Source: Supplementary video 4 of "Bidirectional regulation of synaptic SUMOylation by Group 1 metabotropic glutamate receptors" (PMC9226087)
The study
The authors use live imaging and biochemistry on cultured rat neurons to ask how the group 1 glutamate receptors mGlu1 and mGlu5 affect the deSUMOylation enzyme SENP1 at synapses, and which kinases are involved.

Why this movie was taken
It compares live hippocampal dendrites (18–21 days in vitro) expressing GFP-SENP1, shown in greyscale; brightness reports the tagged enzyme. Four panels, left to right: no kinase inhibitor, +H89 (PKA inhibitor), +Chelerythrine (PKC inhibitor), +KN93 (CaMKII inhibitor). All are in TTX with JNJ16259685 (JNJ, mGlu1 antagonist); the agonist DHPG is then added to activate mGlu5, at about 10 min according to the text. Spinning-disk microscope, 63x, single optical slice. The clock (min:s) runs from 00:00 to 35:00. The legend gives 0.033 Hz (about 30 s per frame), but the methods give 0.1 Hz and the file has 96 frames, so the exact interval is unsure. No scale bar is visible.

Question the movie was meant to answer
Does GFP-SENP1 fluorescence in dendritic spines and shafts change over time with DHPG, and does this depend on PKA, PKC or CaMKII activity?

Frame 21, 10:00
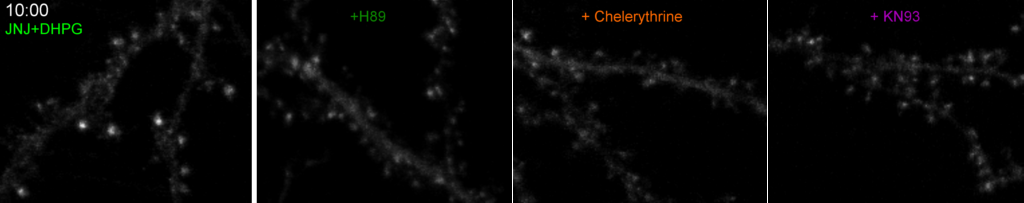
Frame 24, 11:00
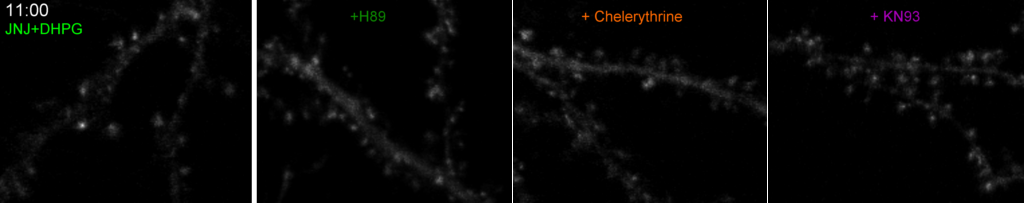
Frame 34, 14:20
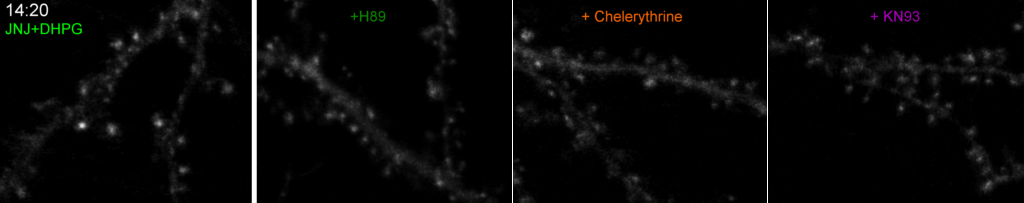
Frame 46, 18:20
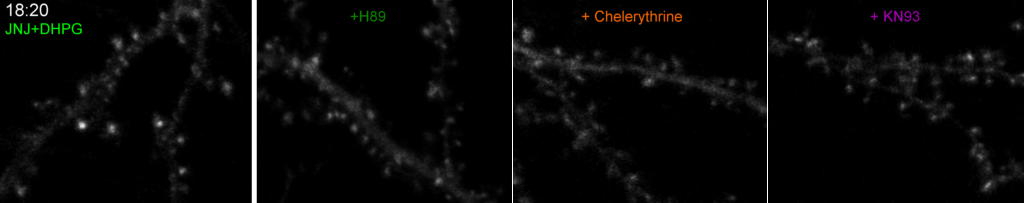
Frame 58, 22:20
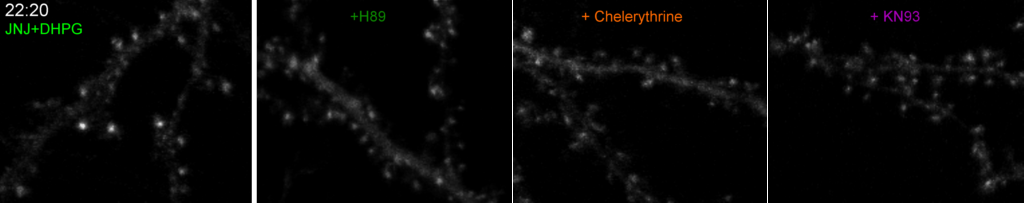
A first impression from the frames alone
One shaft-side head switches on within 20 s of DHPG and stays on. Seen: up to 10:00 this place is a diffuse shoulder of the shaft. By 10:20 it is a compact spot while most neighbouring heads and the shaft dim, and it remains a distinct bright spot to 35:00, long after the others have recovered. A focus excursion that fully reversed should have erased it. Inference: either the slice settled permanently at a slightly different depth, so before and after compare different parts of the dendrite, or this spine captured SENP1 or changed shape quickly and lastingly. The step coinciding with dimming elsewhere favours a lasting focus offset, but a fast local mGlu5 response is not excluded.

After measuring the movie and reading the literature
Spine "switch-on" is probably a lasting focus shift
One spot on a neuron's branch does become compact and bright between two frames as the drug label appears, but in the same 20 seconds that panel dims by a third and other spots lastingly appear or fade, so a shift of the imaged slice is likelier than one spine suddenly capturing the enzyme, although depth was never recorded.

What cannot be tested comes first: this is a single optical slice with no z-stack, volume marker or vehicle addition, so depth is inferred, not seen.

Seen. One head in one untreated dendrite, on its upper-left margin, changes from a diffuse shoulder to a compact spot between 10:00 and 10:20 and stays so to 35:00. Its core rises from 46 to 61 in one frame and averages 73 over the following minutes, while its surround falls. The best changepoint is exactly 21|22.

Seen around it. In the same interval the panel loses 34% of its signal; the three inhibitor panels barely change in brightness. Of 77 spots, 45 step down. When brightness has nearly recovered, in frames 46-60, 13 of 77 are still down and 2 of 77 up, including this head. Scaled to the median spot, 6 are lastingly up and 5 down. At 37 sham boundaries in this panel the totals never exceed 2 raw or 1 scaled. Some lasting losses are heads that moved sideways out of a fixed measuring disc. With the head masked, the remaining pattern jumps in one frame and does not return, and clipping faint pixels does not reproduce it.

Inference. A different section of the same dendrite after solution addition explains simultaneous gains and losses with little change in the wider-disc total. I put a lasting shift, passive or by refocus, at about 80%. Capture of SENP1 by this spine is about 7%, and a local shape change or movement about 8%.

Against this reading: raw gains are only 2 of 77; the panel was already drifting slightly; pattern persistence alone also occurs in the inhibitor panels; the chelerythrine panel has 5 of 68 scaled up-steps at this boundary without dimming; and one other movie has larger pattern jumps unrelated to drug addition. None of the 3 other movies shows a panel-wide dim-and-repattern step at addition.

The source paper neither reports nor plots this. Fig. 5 gives snapshots and bars; Fig. 3b has small undiscussed dips around solution changes. Supplementary controls are averages.

So the first reader's observation stands, with its location corrected. Its favoured reading, a lasting focus offset, is likelier than biology but unproven. The claim covers this panel only: single-spot values before and after 10:00 may sample different sections. It says nothing against the published averages. A z-stack with a volume marker and vehicle addition would settle it.

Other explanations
(a) This spine captured SENP1 within 20 s through mGlu5: about 7%. For: a true raw increase (x1.35, then x1.71) while 45/77 spots fell, locked to the DHPG label. Against: 18 of 77 spots-steps of other signs are not needed for it, namely 13/77 lasting raw losses in the same frames; scaled signal does not keep rising; published averages rise over tens of minutes.
(b) Rapid shape change or local movement of the spine/shaft, with or without DHPG: about 8%. For: it compacts, wider-disc total is nearly level (25.2 to 22.6, then 25.6), and head positions shift 1-2 px in different directions. Against: shaft and most heads dim together. PMC8095717 found no lasting spine shrinkage with DHPG in slices, a different preparation.
(c) Edit, splice or stage re-find at the pause: about 5% as a pure edit. The clock step changes from 30 s to 20 s exactly here. Manual refocus is counted under the favoured explanation; the movie cannot separate it from a passive jump.
(d) Gain or display change alone: rejected; it cannot raise 2 and lower 45 of 77 spots. A black-level offset was simulated and falls short.
(e) Noise: rejected (t=7.7, sustained 75 frames).

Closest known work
Nearest opened paper: PMC9226087 (source). Same probe, drug and cells; slow average spine accumulation (1.277 at 50-55 min, 1.14-1.17 at 20-25 min), no single-head 20 s step. What is left as new: only the note that the untreated panel of video 4 probably changes section at 10 min; nothing new biologically.
PMC5943362 (opened at passages): thermal drift, uneven slides and 3D cell motion prevent one focal plane serving a time-lapse. Same kind of artefact; yeast, bright-field, gradual.
PMC8095717 (opened at passages): DHPG in hippocampal slices, no persistent spine shrinkage; two-photon, no SENP1.
PMC5823917 and PMC7693135: seen only as search openings, not opened. The source's reference 7 (Ubc9 trapping in spines) known only through the source text.

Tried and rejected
Not discriminating: whole-panel correlation (0.975 vs 0.946; other panels similar); log-ratio spread (adjacent-segment SD 0.30 vs 0.21-0.27); persistence of pattern alone (inhibitor panels 0.79-0.89); first counts of abrupt up-steps (all panels and movies have some).
Corrected from my first draft: I had said at least four other spots step up. In raw counts only one other does (y169,x32); the rest (17,162; 38,182; 45,120; 152,173) are gains only relative to a dimmer panel. 'No comparable jump elsewhere' holds for the main movie only; the third other movie has larger ones, whose lateral or axial origin I did not separate.
Top 'gains' at y<33, x<81 were the on-screen label; the gain at (86,226) is head E moving sideways. Clipping control run: partial effect only. First script failed on import.

